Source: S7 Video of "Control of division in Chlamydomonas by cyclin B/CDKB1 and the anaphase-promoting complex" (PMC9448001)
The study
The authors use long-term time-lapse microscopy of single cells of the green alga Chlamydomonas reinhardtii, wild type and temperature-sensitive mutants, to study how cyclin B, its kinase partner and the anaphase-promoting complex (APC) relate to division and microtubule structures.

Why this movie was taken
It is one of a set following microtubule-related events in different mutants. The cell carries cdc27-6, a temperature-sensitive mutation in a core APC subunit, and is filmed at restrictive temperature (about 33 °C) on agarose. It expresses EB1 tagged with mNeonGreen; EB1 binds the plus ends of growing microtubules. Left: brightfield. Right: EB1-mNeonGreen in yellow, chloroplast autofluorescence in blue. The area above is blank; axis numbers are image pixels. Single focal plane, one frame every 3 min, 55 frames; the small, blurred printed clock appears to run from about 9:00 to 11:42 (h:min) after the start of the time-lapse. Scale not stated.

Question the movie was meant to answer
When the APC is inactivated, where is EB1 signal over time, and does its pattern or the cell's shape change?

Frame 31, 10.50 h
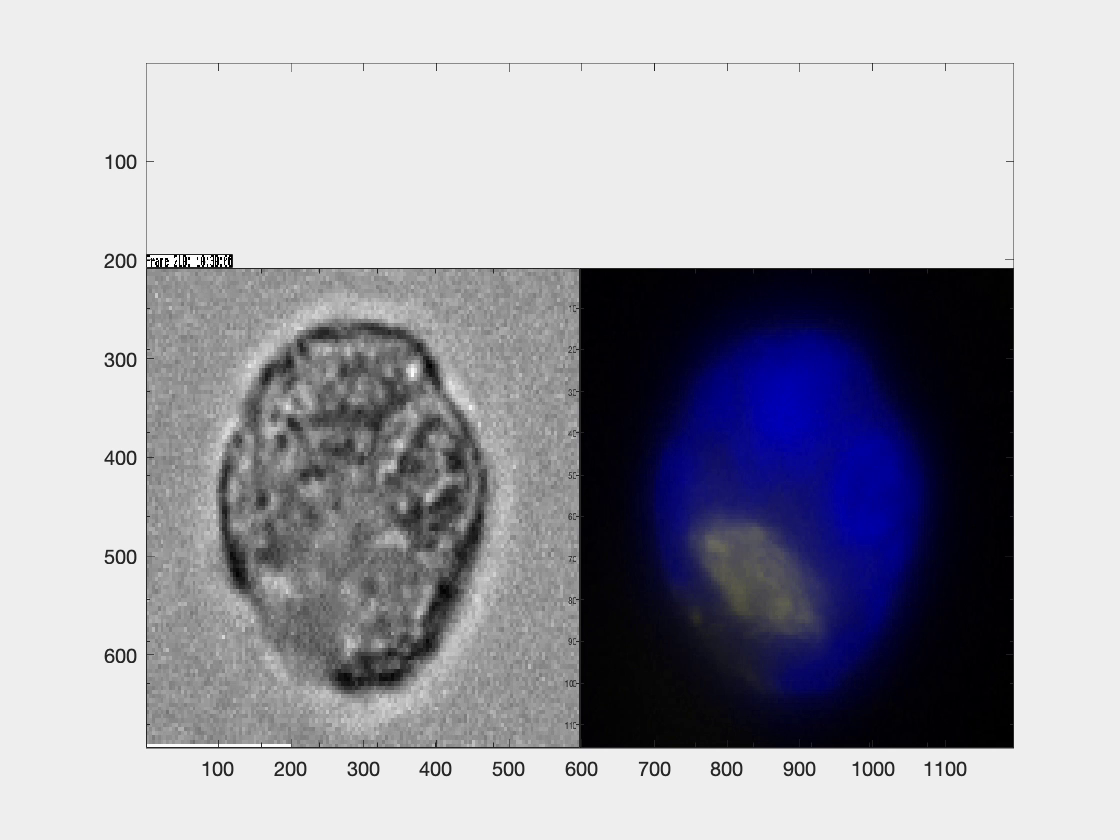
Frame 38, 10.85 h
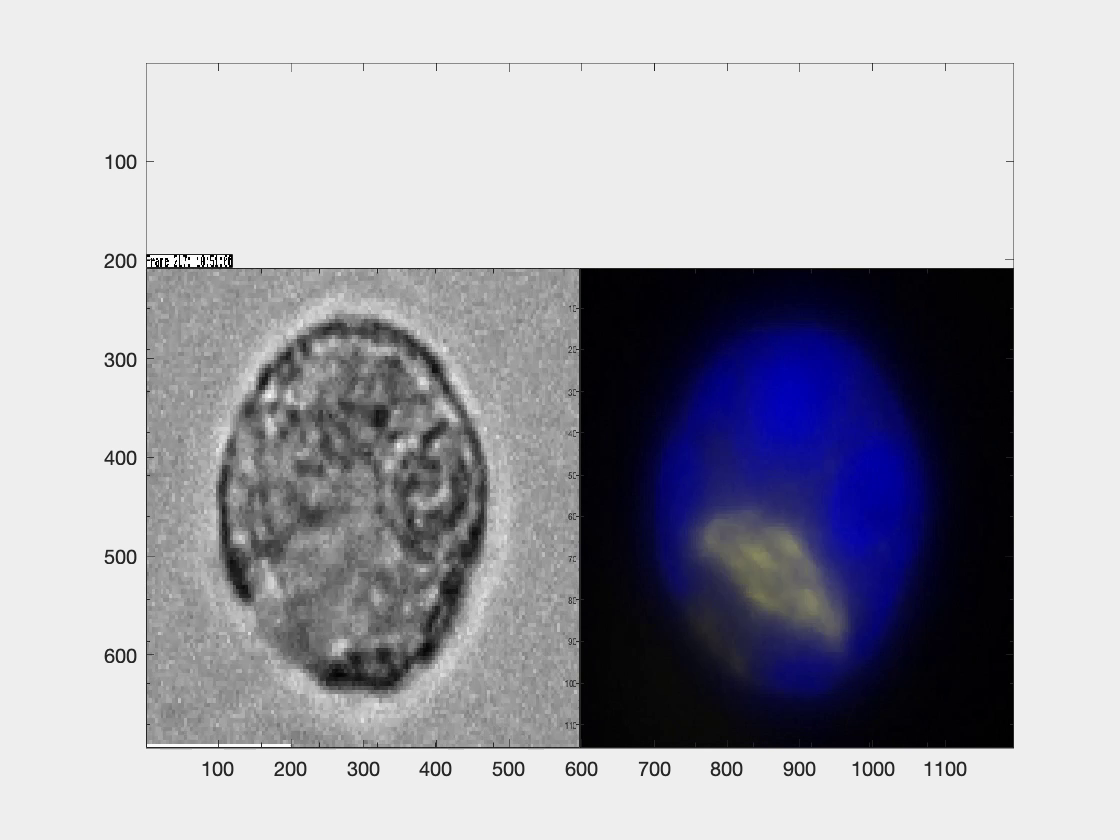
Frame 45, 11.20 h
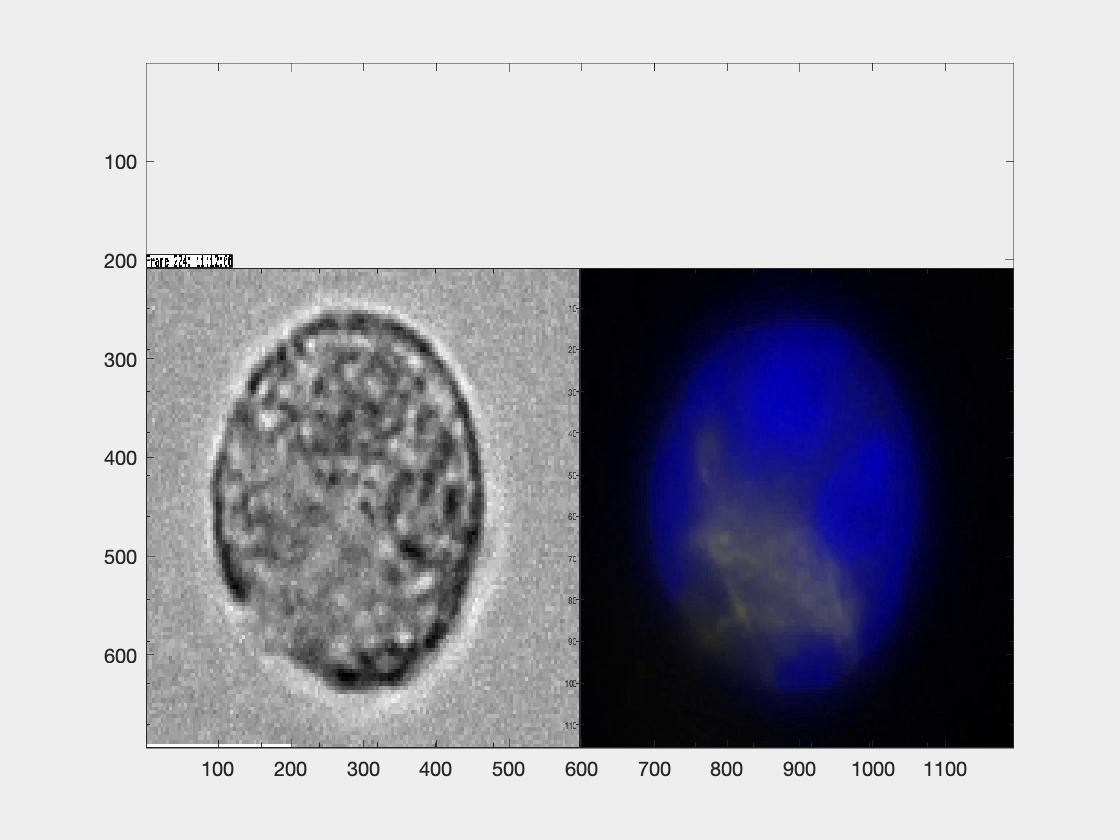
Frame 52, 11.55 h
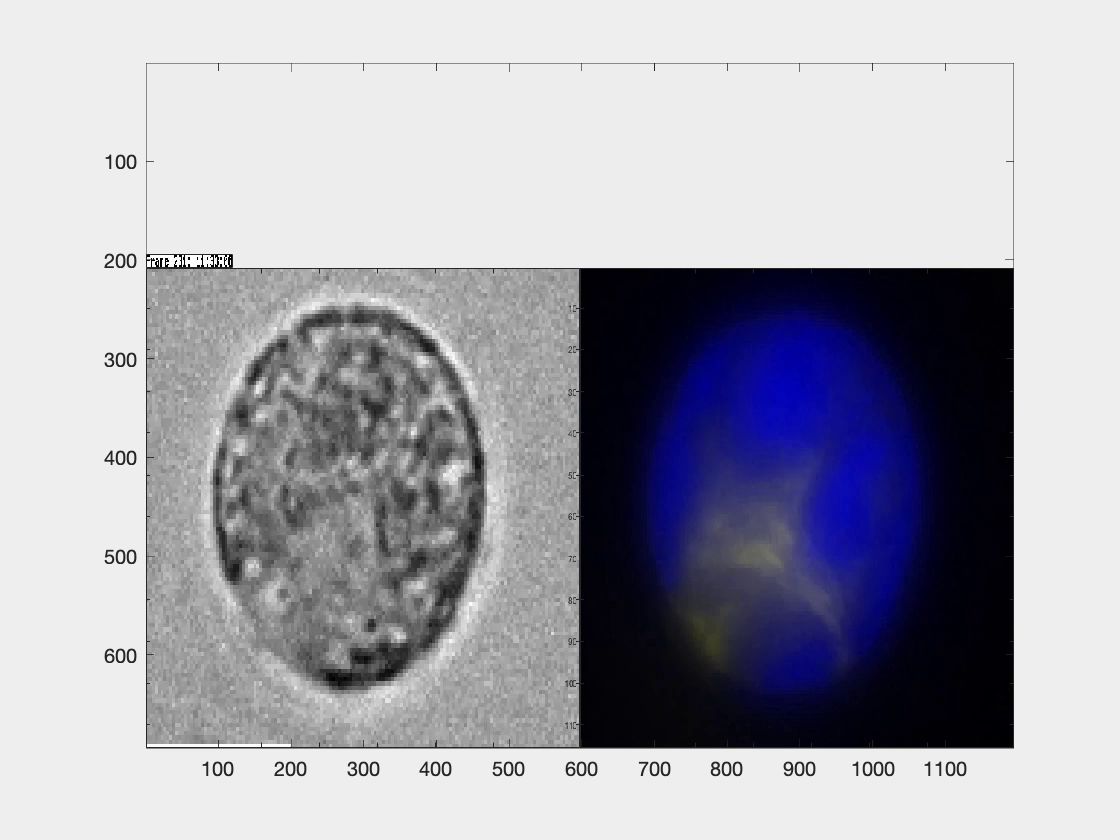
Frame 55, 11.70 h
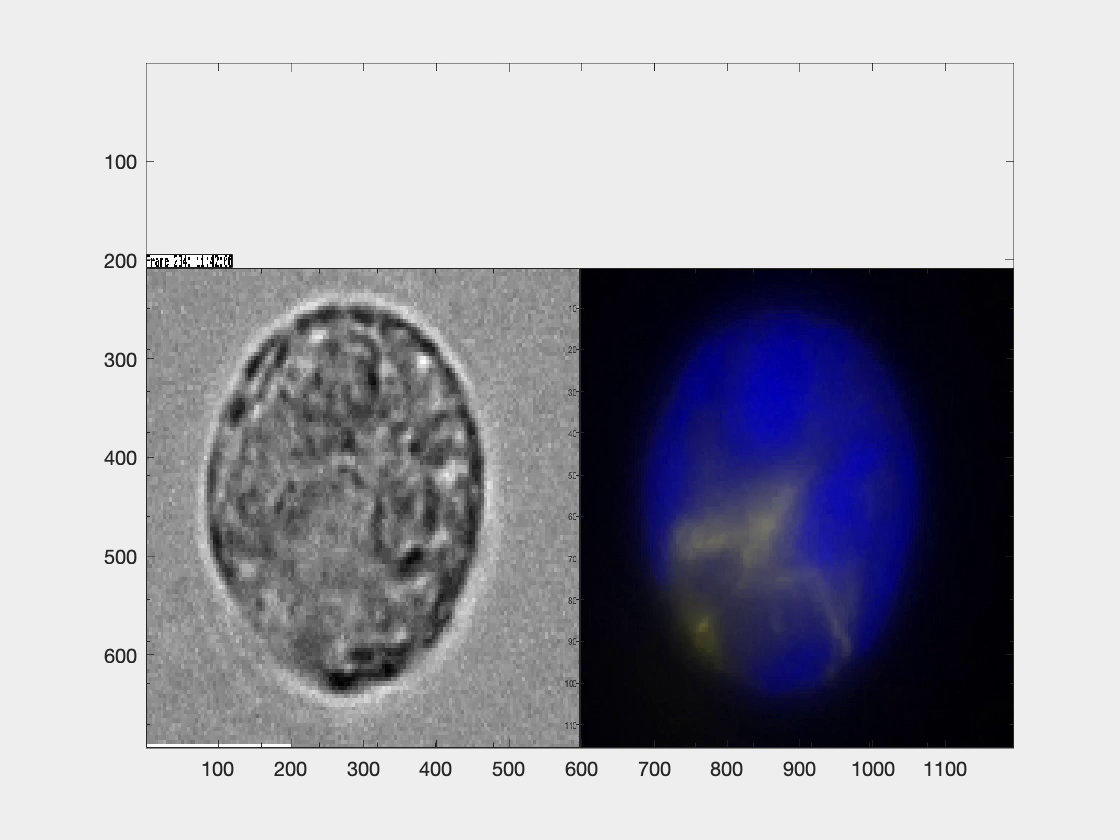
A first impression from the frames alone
A long-held spindle disperses without visible anaphase, then a different EB1 array with an anterior focus appears. Seen: one undivided EB1 body lasts about 75-80 min, frays from 11.00 h and spreads into streaks by 11.20 h. Shifting bands and an anterior cortical focus follow by 11.70 h, with no separated halves and no lasting furrow. Known: without APC activity, cyclin B and cohesin should persist, so an intact spindle might be expected to remain. Inference: spindle maintenance may fail, or basal-body nucleation may recover, while the cell stays biochemically mitotic. Leaky slippage is the alternative. The background asks where EB1 goes but does not predict this second array.

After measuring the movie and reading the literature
Arrested alga's stalled spindle slowly comes apart
In one algal cell whose APC is disabled, the stalled spindle loosens over about 80 minutes and then breaks into shifting bands without dividing, and four cells of a second APC mutant also spread their spindle signal with time, although the paper calls such spindles stable for many hours.

What is not known comes first. No marker for cyclin B, chromosomes or the nuclear envelope accompanies EB1 in the APC-mutant movies, so neither the cause of dispersal nor the biochemical state of this cell was tested. The comet test for a continuing mitotic-like state favours it in 1 of 5 APC-mutant cells, opposes it in 1 and is ambiguous in 3.

What is seen: in this cdc27-6 cell the anterior EB1 focus splits at 9.70 h and a compact spindle-like body forms at 9.75 h. It remains one body for about 80 min while loosening: the share of EB1 in a fixed bright area falls from 0.68 to 0.38 by 11.00 h and about 0.30 from 11.20 h. The outline is lost at about 11.10-11.25 h. Shifting bands and a weak anterior spot follow, without separated halves or a furrow. Since anterior haze appears by frame 28, "disperses, then a second array appears" is too sharp. EB1 signal does not fall, and brightfield and chloroplast sharpness stay steady, which argues against bleaching and focus drift, though not against tilt.

Spreading repeats in 4 of 4 cdc20-1 cells, but to different degrees: the top cell loses its outline, right and bottom stretch and bend, and left stays fairly compact. Signal drops in all four together at about frame 130, so later changes there, including the top cell's bright new focus, are weak evidence.

Is it slippage? In this cell, edge comets vanish when the spindle forms and remain absent to the end, whereas in the one wild-type cell they return in the frame after the first and second spindles. The measure is imperfect: wild type dips before mitosis without a spindle, and S7 is slightly higher after dispersal than during the spindle. In cdc20-1 the index rises late, most clearly in the top cell, so slippage is live for that cell.

The paper calls these spindles stable for many hours. Figs 9 and 10 end while spindles are compact; Fig 11 and S7 Fig run to 100 min and show sustained spindle-mask signal in all seven cdc20-1 cells. That argues against early loss, but does not report shape. Fig 3 shows CYCB1-GFP persisting in other cdc27-6 cells, with one changing to a fan shape.

Decay of prolonged metaphase is known in human cells. What remains new is a live record of spreading in five algal cells, and dispersal without comet return in one. Z-stacks of EB1 with tagged CYCB1 over several hours would decide: cyclin loss at dispersal would make it slippage.

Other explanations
1) Leaky APC or slippage towards interphase (about 25%). For: a weak anterior spot and more cytoplasmic EB1 in S7; the S8 top cell gains a single focus at frames 130-141 with rim index 2.8-3.5, above its pre-mitotic 2.4-2.9; the right cell reaches 1.9-2.7 against 0.8-1.4 before (but its bent EB1 strand lies along the edge); bottom (1.8-2.1) and left (1.9) rise partly. Against in S7: no comet return, no furrow. 
2) Spindle tilt or movement through one focal plane (about 15%). For: single plane, axis rotates; in S8 total EB1 drops in all four cells together at about frame 130 (23.0 to 15.4, 16.9 to 12.9, 18.3 to 12.8, 15.4 to 11.5), which suggests a focus, illumination or display change, so S8 changes after frame 129, including the top cell's new focus, are weak evidence. Against: S7 signal and focus measures are steady, and S8 spreading precedes frame 130. 
3) Heat, light or general decline (about 10%). For: many hours at restrictive temperature, cell swelling (area about 78,000 to 86,000 px). Against: wild type divides three times in S4, though it was not held in mitosis. 
4) Aberrant cytokinetic array: bands mostly follow the old spindle axis and lack the sharp line of S4 frames 32-37, but the arm in frames 54-55 leaves it open; not separately tested. 
5) Bleaching or display scaling: not supported in S7.

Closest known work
PMC3149067 (opened passages), nearest: human cells held in metaphase (Cdc20 depletion, non-degradable cyclin B and others) scatter chromosomes after a delay (means 44-360 min) with spindle defects and centriole separation, while cyclin B and securin persist in tested cases. Same: a metaphase arrest decays without normal exit. Differs: human cells, chromosomes followed; no comet test. PMC9448001 (opened, source): same cells and arrest, called stable. PMC9340479 (opened passages): fission yeast arrested by Slp1/Cdc20 silencing start cytokinesis with cyclin B still present; differs in showing septation, not spindle dispersal. PMC8081180 (abstract only): Chlamydomonas replication mutants without spindles. Ref 29, the earlier Chlamydomonas tubulin staining paper, was not found in the open collection and is unchecked. Left as new: the live time course of EB1 spreading in APC-mutant Chlamydomonas (5 cells) and dispersal without comet return (1 cell).

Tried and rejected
The first integration included the bright figure margin; redone. The first S8 top-cell shape values caught the white plot frame; redone with corrected boxes. The clock crop missed the clock. A sharp onset at 11.00 h was rejected: spreading is gradual. The first report's use of late S8 changes, including the top cell's new focus, was weakened by the simultaneous signal drop at about frame 130. Its claim that spindle upkeep and comet suppression separate was narrowed from APC loss in general to one cell. S3 and S9 were not opened; no CYCB1-GFP movie of cdc27-6 is supplied.

